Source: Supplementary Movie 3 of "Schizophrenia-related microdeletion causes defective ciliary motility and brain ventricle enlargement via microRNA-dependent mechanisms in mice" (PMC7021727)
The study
The authors use mouse models of 22q11-deletion syndrome, a human microdeletion associated with schizophrenia, including mice with one copy of the microRNA-processing gene Dgcr8. They study the size of the brain ventricles and the ependymal cells that line the ventricle walls and carry motile cilia, using MRI, bead-flow assays, and imaging of cilia in slices, whole-mounts and living mice.

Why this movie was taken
It is the wild-type (WT) member of a pair; the companion movie shows a Dgcr8+/– slice. It shows an acute brain slice from an 8-month-old WT mouse, kept alive ex vivo and filmed with differential interference contrast (DIC) to view ciliary beating in the lateral ventricle. There is no fluorescent marker: grey levels come from transmitted light only. Single panel, 300 frames. The printed clock runs from 00:00 s to 04:59 s; its format is not explained and the frame rate for this movie is not stated. Printed scale bar 100 µm.

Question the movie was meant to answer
How do the motile cilia move in a WT slice, in pace and in coordination with one another, as a reference for the mutant?

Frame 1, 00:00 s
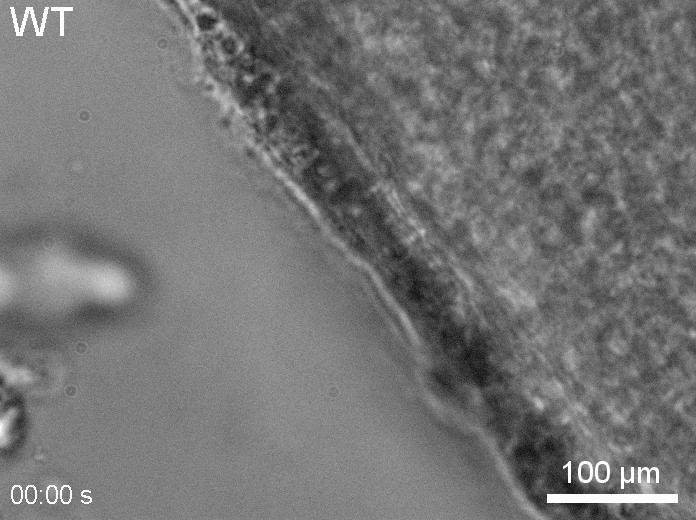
The wall of the lateral ventricle is lined by ependymal cells, a single epithelial sheet separating cerebrospinal fluid from brain tissue. Each mature cell carries a tuft of motile cilia, driven by axonemal dyneins that use ATP to slide microtubule doublets and bend the shaft. In the intact brain, shared planar orientation and hydrodynamic coupling let neighbouring tufts beat in concert and push fluid along the wall. The experiment asks how fast and how coordinately these cilia beat with both Dgcr8 copies present, as the reference for a mutant with reduced microRNA processing.

Here the ventricular wall survives as a continuous border between open, fluid-filled lumen and granular parenchyma. The darker band behind the border looks too thick at the printed scale to be ependyma alone, so it probably includes subependymal tissue or a tilted cut face. The pale fringe along the lumen is where cilia should stand, though individual shafts are not resolved. The blurred bodies in the lumen lie out of focus and may be choroid plexus or loose tissue; if free, they could report flow. The lining looks largely intact, but one still frame cannot show whether its cilia are beating.

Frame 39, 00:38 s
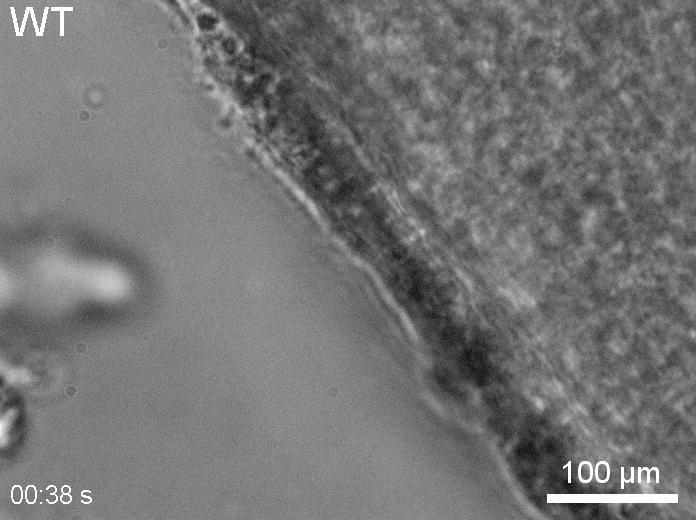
The ependymal cilia are probably beating. Fine, oblique wisps along the luminal edge change form from frame to frame while the parenchyma and the cell bodies behind them hold still, so slice drift is excluded. The change is rhythmic in places: beside the irregular upper lining the fringe repeats about every two frames, and further down the smooth lining about every two and a half. Dyneins cycling on ATP would give such a rhythm. A beat at or above half the frame rate would look slower than it is, so this is a cadence per frame, not a beat rate, and phase between tufts is not resolved.

The fluid beyond the cilia is already flowing. Faint particles travel up along the wall and outward: one slows from about 10 to 7 µm per frame as it goes from 115 to 150 µm off the wall, and another from about 21 to 16 as it goes from roughly 60 to 80 µm. The large blurred bodies stay put, so they are anchored or settled.

The clock advances one unit per frame and does not settle the frame rate.

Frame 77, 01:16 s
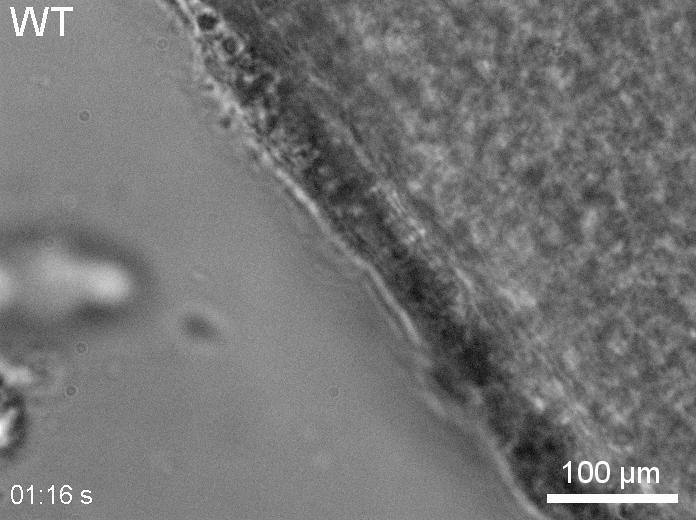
The fluid beside the ependyma is moving in a directed stream, fastest near the wall. A dark, out-of-focus body, probably a loose cell or tissue fragment, enters from beyond the lower lining at 01:09. By 01:16 it has gone about 150 µm further along the lumen and farther from the wall, its steps shortening from over 25 to about 16 µm per frame, and its long axis has turned, as tumbling in a velocity gradient would produce. Smaller pale particles agree: one slows steadily from about 27 to 9 µm per frame between 00:53 and 01:13 as it goes from 70 to 150 µm off the wall, and another from about 19 to 11 as it goes from 75 to 105 µm. Loss of speed with distance is what a ciliated wall should produce, whereas bath perfusion alone should be slowest beside the tissue.

The ciliary fringe keeps changing over still epithelium, with the two-frame rhythm persisting at the upper lining, so beating probably continues; phase between tufts remains unresolved. Several small rings in the lumen hold fixed positions and probably lie in the optics or on the chamber.

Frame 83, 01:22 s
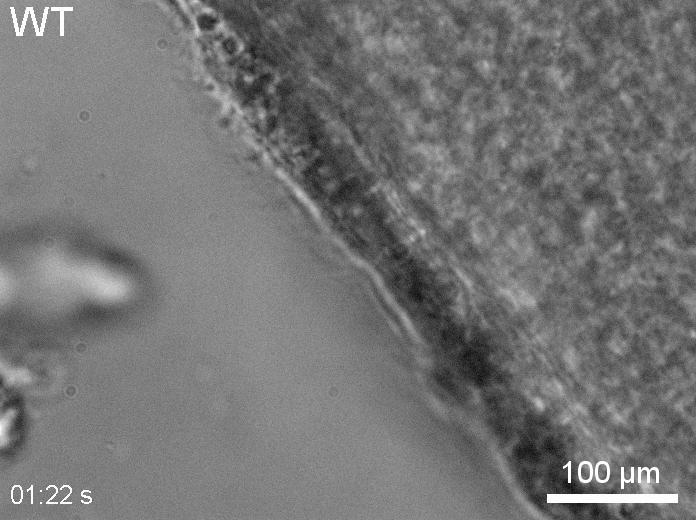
The fluid beside the ependyma is flowing in a sustained, directed way, and the dark fragment can now be followed step by step. It keeps moving away from the wall at a shallow angle, advancing about 16 µm per frame at first and roughly 10–14 µm per frame later. It then bends around the end of the large blurred body and merges with that body's rim, so the body's apparent change in shape is probably just the fragment overlapping it. Two paler particles, first seen about 100 µm off the wall, move the same general way at about 17 and 15 µm per frame, so all are probably carried by bulk flow. The pale particles slow a little in open fluid, so the fragment's slowing may reflect its distance from the wall as much as diversion around the obstacle, though it may also be touching it.

The ciliary fringe is still shifting along the wall, so ciliary pumping is a plausible driver, but bath flow is not excluded. The beat rate in real time and coordination between tufts remain unresolved.

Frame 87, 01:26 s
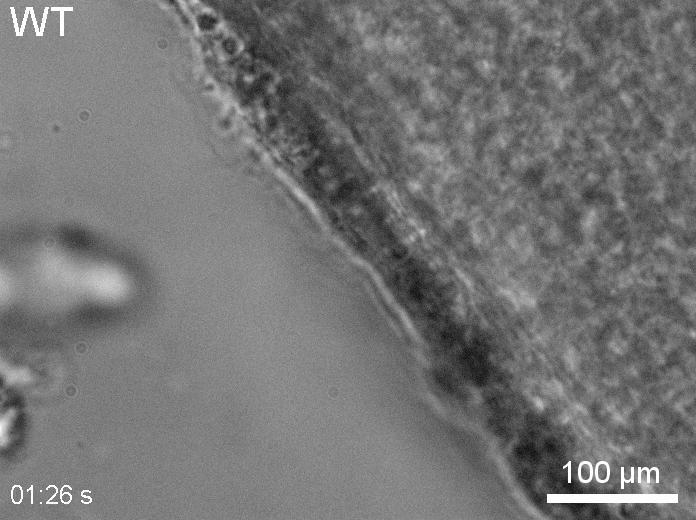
Flow along the ependymal wall continues, now shown by a second, independent tracer. A small particle about 100 µm into the lumen travels steadily at roughly 11–14 µm per frame, nearly parallel to the wall and drifting slightly away from it. It also becomes darker and sharper, so it is probably moving through depth into the focal plane.

The larger fragment is not stuck. It moves in the same general direction along the rim of the stationary blurred body, slowing from about 12 to 5–9 µm per frame. The small particle keeps its pace in open fluid, so the whole stream has not weakened. Local drag or intermittent contact near the body probably slows the fragment, although the two may only overlap at different depths.

Ciliary wisps keep changing along the lining while the cells behind hold still, consistent with continued beating. Shared motion of these tracers supports bulk flow but cannot separate ciliary pumping from bath flow.

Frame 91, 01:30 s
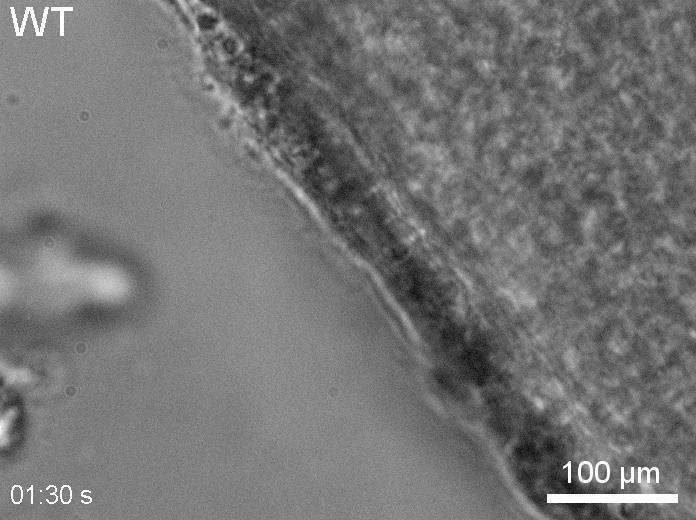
The fluid beside the ependyma keeps moving in one direction in the focal layer, and slower for tracers further out. The small particle advances in even steps of about 10 µm per frame, down from 11–14, as it drifts from about 120 to 135 µm off the wall. It diverges from the wall by about 20°, and its blurring suggests it is leaving the focal plane. The larger fragment, further out, continues at 5–9 µm per frame and now projects beyond the blurred body's rim, arguing against firm attachment. Earlier tracers nearer the wall covered 15–25 µm per frame. Several particles now share this fall with distance, which fits cilia driving the fluid at the wall, whereas passive flow usually slows towards a still surface. Unknown depths keep it from being proof.

A second current may exist at another depth. A very faint, broad shadow, too blurred to be in the focal layer, has entered the lumen beside the upper lining and is creeping down it, against the tracers. It is probably a large piece of debris far above or below the cilia.

Wisps along the ependymal fringe still change, consistent with ongoing beating, but their phase remains unresolved.

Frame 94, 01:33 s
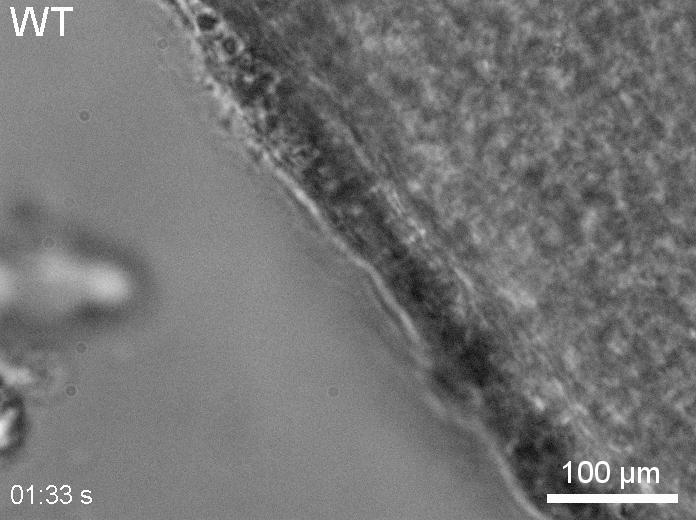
The stream beside the ependyma is still directed and steady, with no reversal or stall. The small particle makes one more step of about 9 µm and then leaves the field, ending that track. The larger fragment, about 170–180 µm from the wall, covers roughly 17 µm in three frames (4–7 µm per frame). It is still heading away from the wall, at about 25°, and it pales, so it is probably moving out of focus.

The fragment now stands out further from the blurred body's rim yet has not sped up, which makes contact drag a weaker explanation for its slowness. It may simply sit in slower fluid. The order of about 20, 10 and 6 µm per frame with increasing distance fits wall-driven ciliary pumping, but unknown depths and the nearby obstacle keep this tentative, and bath flow is not excluded.

Fine wisps along the ependymal fringe still change while the tissue behind holds still, so beating probably continues. Rate and phase remain unresolved.

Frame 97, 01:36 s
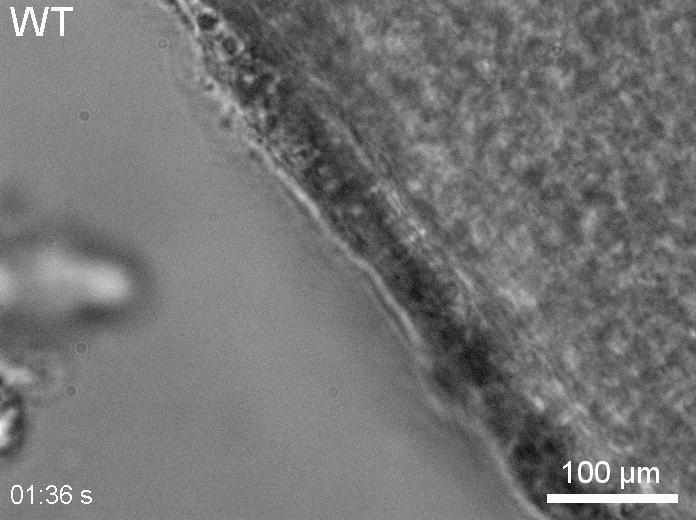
The ependymal cilia probably go on beating, and the fluid further out still carries the fragment the same general way. Beside the wall, faint curved wisps take a different form in each frame with no trend, while the cells at their base stay put. This suits tufts caught at successive points of their stroke. Some wisps reach roughly 15–20 µm into the fluid, longer than ependymal cilia usually are (around 10 µm), so out-of-focus diffraction probably extends them.

The fragment moves about 12–15 µm in three frames, or 4–5 µm per frame, without stalling or reversing, and is now partly out of the field.

The broad shadow, well over 100 µm across, now sweeps down the open lumen beside the upper lining at roughly 20–35 µm per frame, opposite to the fragment and the smaller tracers. Something far from the focal plane is therefore being carried the other way. This could be bath flow or settling, or a return current completing a circulation driven by the cilia. In each case the near-wall stream is not simply the drift of the whole bath, which modestly strengthens the case for ciliary pumping.

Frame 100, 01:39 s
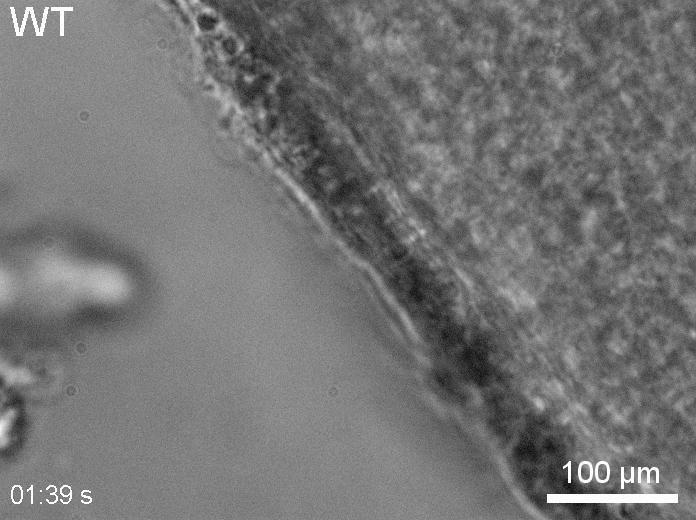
The fluid has now carried the loose fragment almost clear of the field, so it was never firmly attached to the large blurred body, which keeps its outline and position as the fragment leaves. The faint remnant at the field edge shifts in the same general direction in each frame, and too little of it is visible to give a reliable speed. Meanwhile the broad, out-of-focus shadow passes across the blurred body and on down the lumen by about 30 µm per frame, against the fragment. The two must lie in different layers of fluid, so the slice bath does not move as one body. No small particle can be followed near the wall at present.

The ependymal cilia probably continue beating without a visible pause. Beside the irregular upper stretch of lining, thin curved wisps take a new, loop-like form by 01:39, and the fringe further along also changes, while the cells beneath keep their places. Activity at separate sites fits many living tufts cycling, but not necessarily in synchrony: neighbouring cilia could be phase-shifted in a wave or beating independently.

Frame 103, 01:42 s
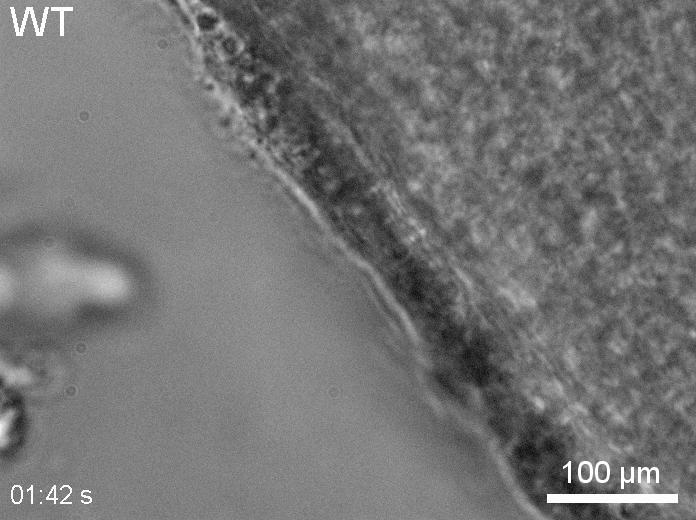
The ependymal cilia probably keep beating, and the loop-like wisp seen at 01:39 beside the irregular upper lining now helps show it. It has changed form by 01:40 and lost its loop by 01:42, while the cells at its base hold their places. A form this brief fits shafts caught at one point of a bend-and-recover cycle better than a strand of debris stuck to the wall. Fine contrast along the smoother lining further down also changes between frames without a trend, so activity is not confined to one patch.

The last trace of the loose fragment fades at the field edge. The broad out-of-focus shadow also moves off, down past the blurred body and the lower edge of the lumen, and a second, weaker one appears beside the upper lining by 01:41. Faint outlines near the blurred body at this time probably belong to the departing shadow. With no small tracer yet followed near the wall, near-wall flow is not measured over these few frames, which does not mean it has stopped.

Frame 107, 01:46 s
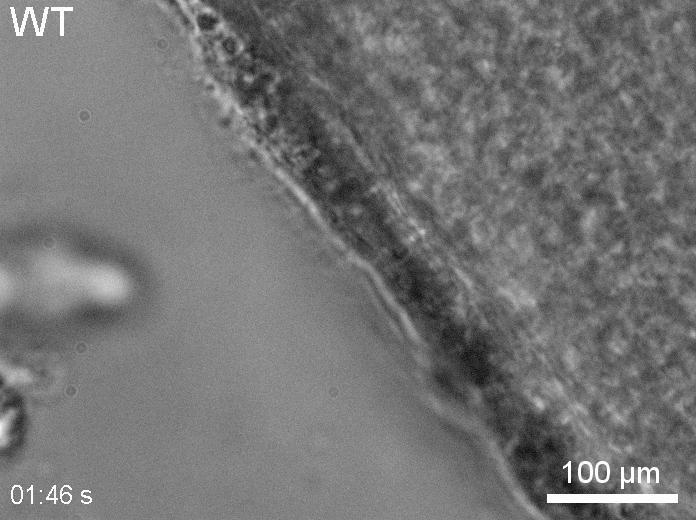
The fluid beside the ependyma is carrying fresh particles in the same direction as before. A small dark particle, about 105 µm off the lower wall at 01:45, advances about 23 µm to 01:46, and a pale one enters close to the lower lining, about 30 µm off it, at 01:46. Far from the wall, at about 275 µm, another particle moves only about 2 µm per frame, almost straight away from the tissue. The stream therefore remains fast near the cilia and nearly still far out, which again suits a driven wall.

The ependymal lining did not visibly change state, and its cilia probably keep beating. Short wisps beside the irregular upper lining and along the smoother stretch below differ from frame to frame, with no trend, while the epithelium and parenchyma hold their places. The upper fringe still repeats about every two frames, a rhythm that passing particles or stirred passive shafts would not readily give. The steady tissue suggests the slice is mechanically stable, but true beat rate and phase between neighbouring tufts remain unresolved.

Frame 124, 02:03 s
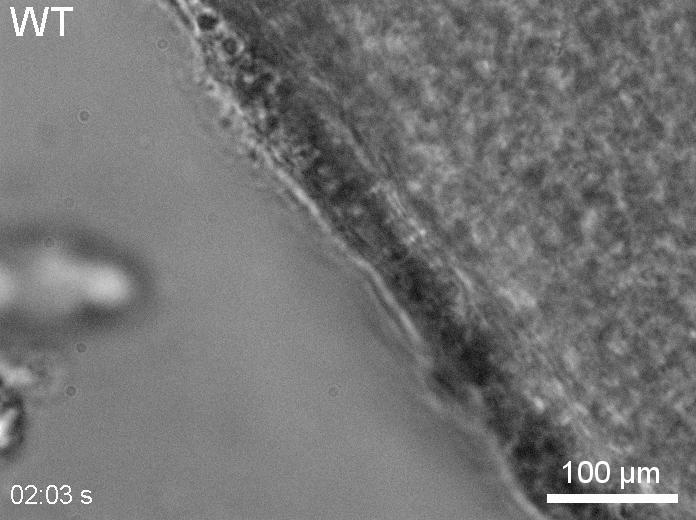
The stream off the ependyma is directed and strongly graded, as two pale particles travelling nearly abreast now show. The inner one, first seen about 30 µm off the lower lining, starts at about 30 µm per frame and slows to about 10 as it reaches 115–120 µm. The outer one starts near 100 µm at about 19 µm per frame and slows to about 9 by 165 µm. Both slow smoothly in open fluid, so an obstacle is not needed to explain it. From 01:58 a dark particle rises along the upper lumen at about 14–17 µm per frame, some 95 µm off the wall and drifting outward. This fits momentum supplied at the ciliated wall and lost to viscosity further out. A faint, broad shadow at another depth again creeps the opposite way beside the upper lining, at about 6 µm per frame.

The cilia probably keep beating without visible rundown. Wisps beside the irregular upper wall and along the smoother stretch change form from frame to frame, while the cell bodies at their base keep their places. If dyneins drive this, the slice is still supplying enough ATP. Phase between neighbouring tufts is still unresolved.

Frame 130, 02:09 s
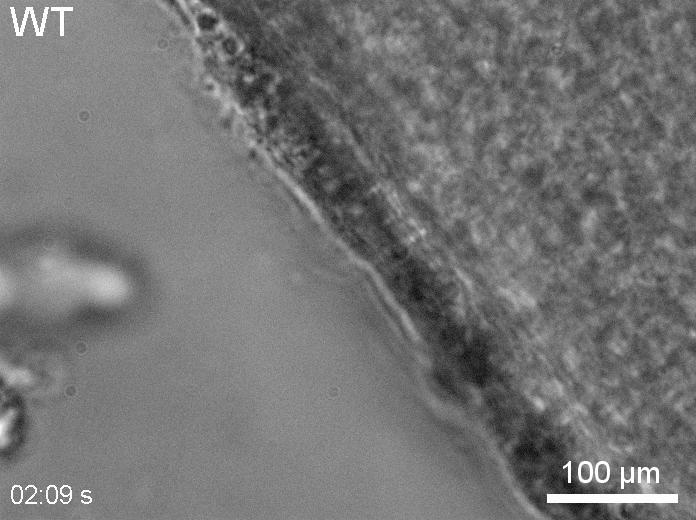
The fluid off the ependyma keeps its direction and goes on losing speed outward. The inner of the two pale particles has reached about 125–130 µm off the wall and slows from about 8 to 5 µm per frame. The outer one, at roughly 170–180 µm, moves about 7 µm per frame and shows through the large blurred body as a small bright patch, sharpest by 02:08–02:09. The blurred body itself keeps its outline, so the particle passes at another depth. A faint pale blur also lies roughly 50 µm off the wall at 02:09, probably another out-of-focus particle.

The ependymal lining stays in the same steady state, and its cilia probably keep beating. Fine contrast along the luminal edge differs between views, both beside the irregular upper wall and along the smoother stretch, with no trend, while the cell bodies behind hold their places. The pale rim of the smoother lining is still continuous at 02:09, although its fine banding has changed. That fits small focus changes or shafts caught at different points of their stroke better than loss of cilia. Phase between tufts stays unresolved.

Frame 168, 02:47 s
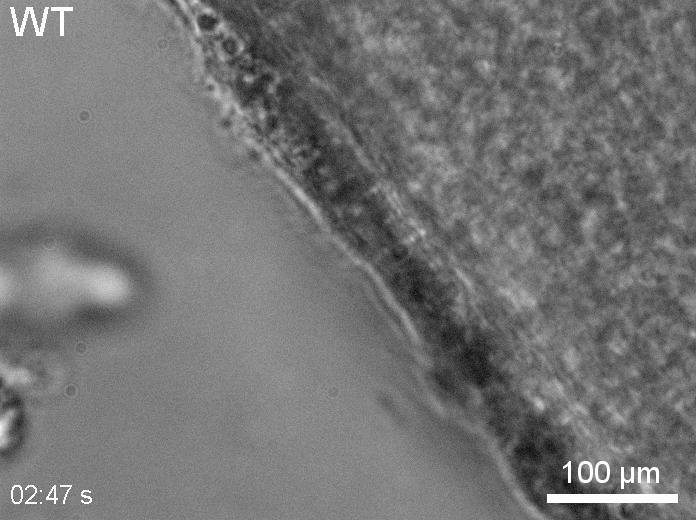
The fluid closest to the ependyma is moving very fast. A dark, elongated smudge, roughly 25 µm long, is at the lower edge of the lumen at 02:46 and about 100 µm further up the lining by 02:47, some 30 µm off it. This is the fastest step and one of the nearest tracers so far. It lies beyond the reach of ependymal cilia, so it is more likely an out-of-focus fragment than part of a tuft. Its speed so near the tissue is hard to reconcile with passive bath flow and fits fluid driven by the cilia.

Slower tracers filled the time before it. One stayed about 40 µm off the smooth and upper lining from 02:11 to 02:18, at about 20 µm per frame. Others, 130–190 µm out, made only about 4–6 µm per frame, all in the same direction. Tracers at similar distances still differ, so depth probably matters too.

The lining holds steady. The fringe still varies without a trend, and the pale rim persists without progressive thinning, which weakens the idea of cilia being lost. The cilia are therefore probably still beating, with phase between tufts unresolved.

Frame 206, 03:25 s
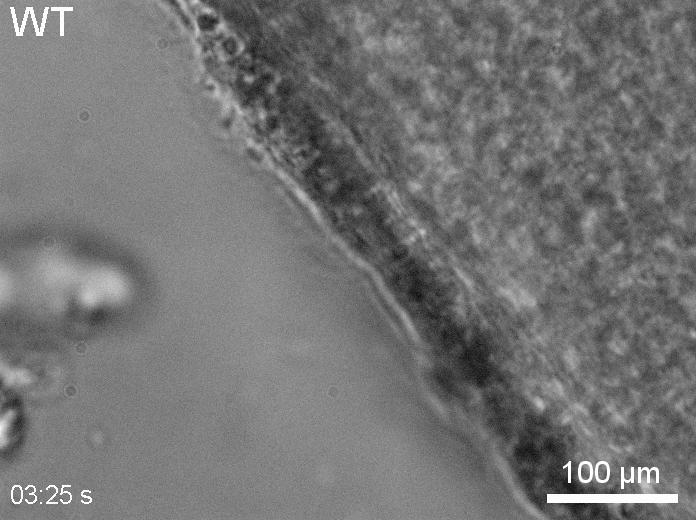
The fluid beside the ependyma is flowing in a directed way, and suspended bodies slow sharply as they leave the wall. The dark fragment from 02:47 can be followed step by step up along the lining and outward. Its steps shrink from about 57 to 44, 39 and then 22–25 µm per frame by 02:51 as it goes from roughly 30 to 50 µm off the wall, and it is down to about 7 by 03:06, at 80–90 µm. A paler, two-lobed body enters from the lower lumen at 02:59, slowing from about 25 to 10, 7 and 4 µm per frame as it goes from roughly 60 to 170 µm out and overlaps the stationary blurred body. Fainter particles share the lumen with them and behave alike.

This strengthens the case for ciliary pumping, since passive bath flow should be slowest beside the tissue. Yet at similar distances the two bodies' speeds disagree, so depth or position along the wall also matters, and the blurred body may slow the second.

The ciliary fringe still varies over a stable epithelium; phase between tufts remains unresolved.

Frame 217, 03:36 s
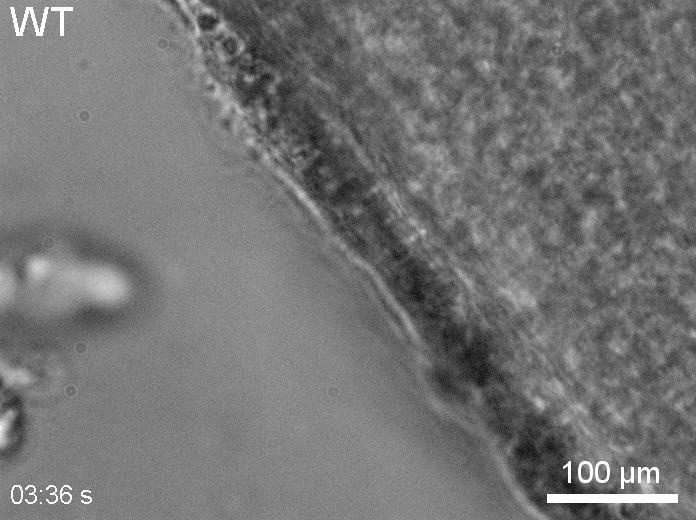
The fluid in the outer lumen keeps moving in the same direction but weakly, consistent with a stream losing momentum to viscosity as it spreads away from the ciliated wall. The pale two-lobed body still shows through the large blurred body as a bright spot, moving about 45 µm in 11 frames. It diverges from the wall by roughly 25–30° and slows smoothly from about 5 to 3 µm per frame as it goes from about 170 to 190 µm out. The blurred body keeps its outline, so the two probably lie at different depths, and direct contact is an unlikely brake, though the obstacle could still slow the fluid around it.

The earlier fragment moved at 4–7 µm per frame at a similar distance, so this second passage supports slow outer flow. Ciliary pumping remains the likelier driver, with bath flow not excluded. The ciliary fringe still varies over stationary epithelium, consistent with continued beating, but rate and phase remain unresolved.

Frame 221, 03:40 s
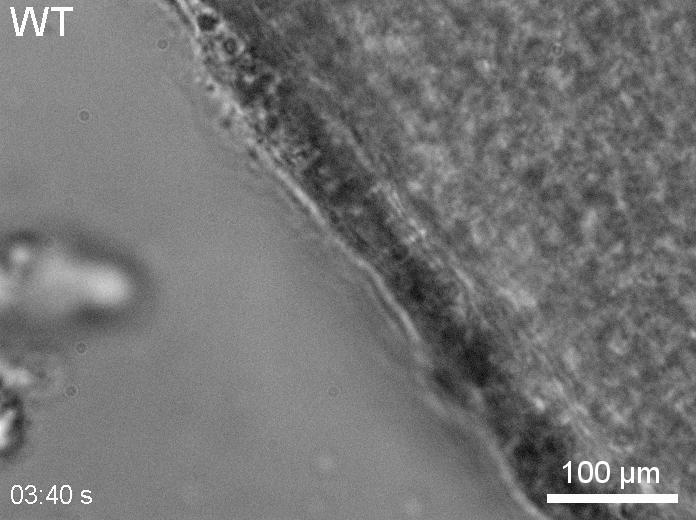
The fluid in the outer lumen is still drifting in the same direction, with no reversal or stall. The small bright body overlapping the large blurred body moves about 16 µm in four nearly even steps of roughly 4 µm per frame, diverging from the wall by about 20–25°. This stays within its recent 3–5 µm range, so the earlier smooth slowing has probably levelled off to a weak, steady drift rather than continuing toward a stop. A single body at unknown depth still cannot separate ciliary pumping from bath flow.

New pale blurs lie about 70–100 µm off the lower lining by 03:40, probably suspended particles out of focus, but they are too faint to match between frames for a speed.

Beside the irregular upper wall, thin arc-like wisps stand out by 03:39 and change form by 03:40 while the cells beneath keep their places. That suits tufts caught at different points of ongoing beating; rate and phase between neighbours remain unresolved.

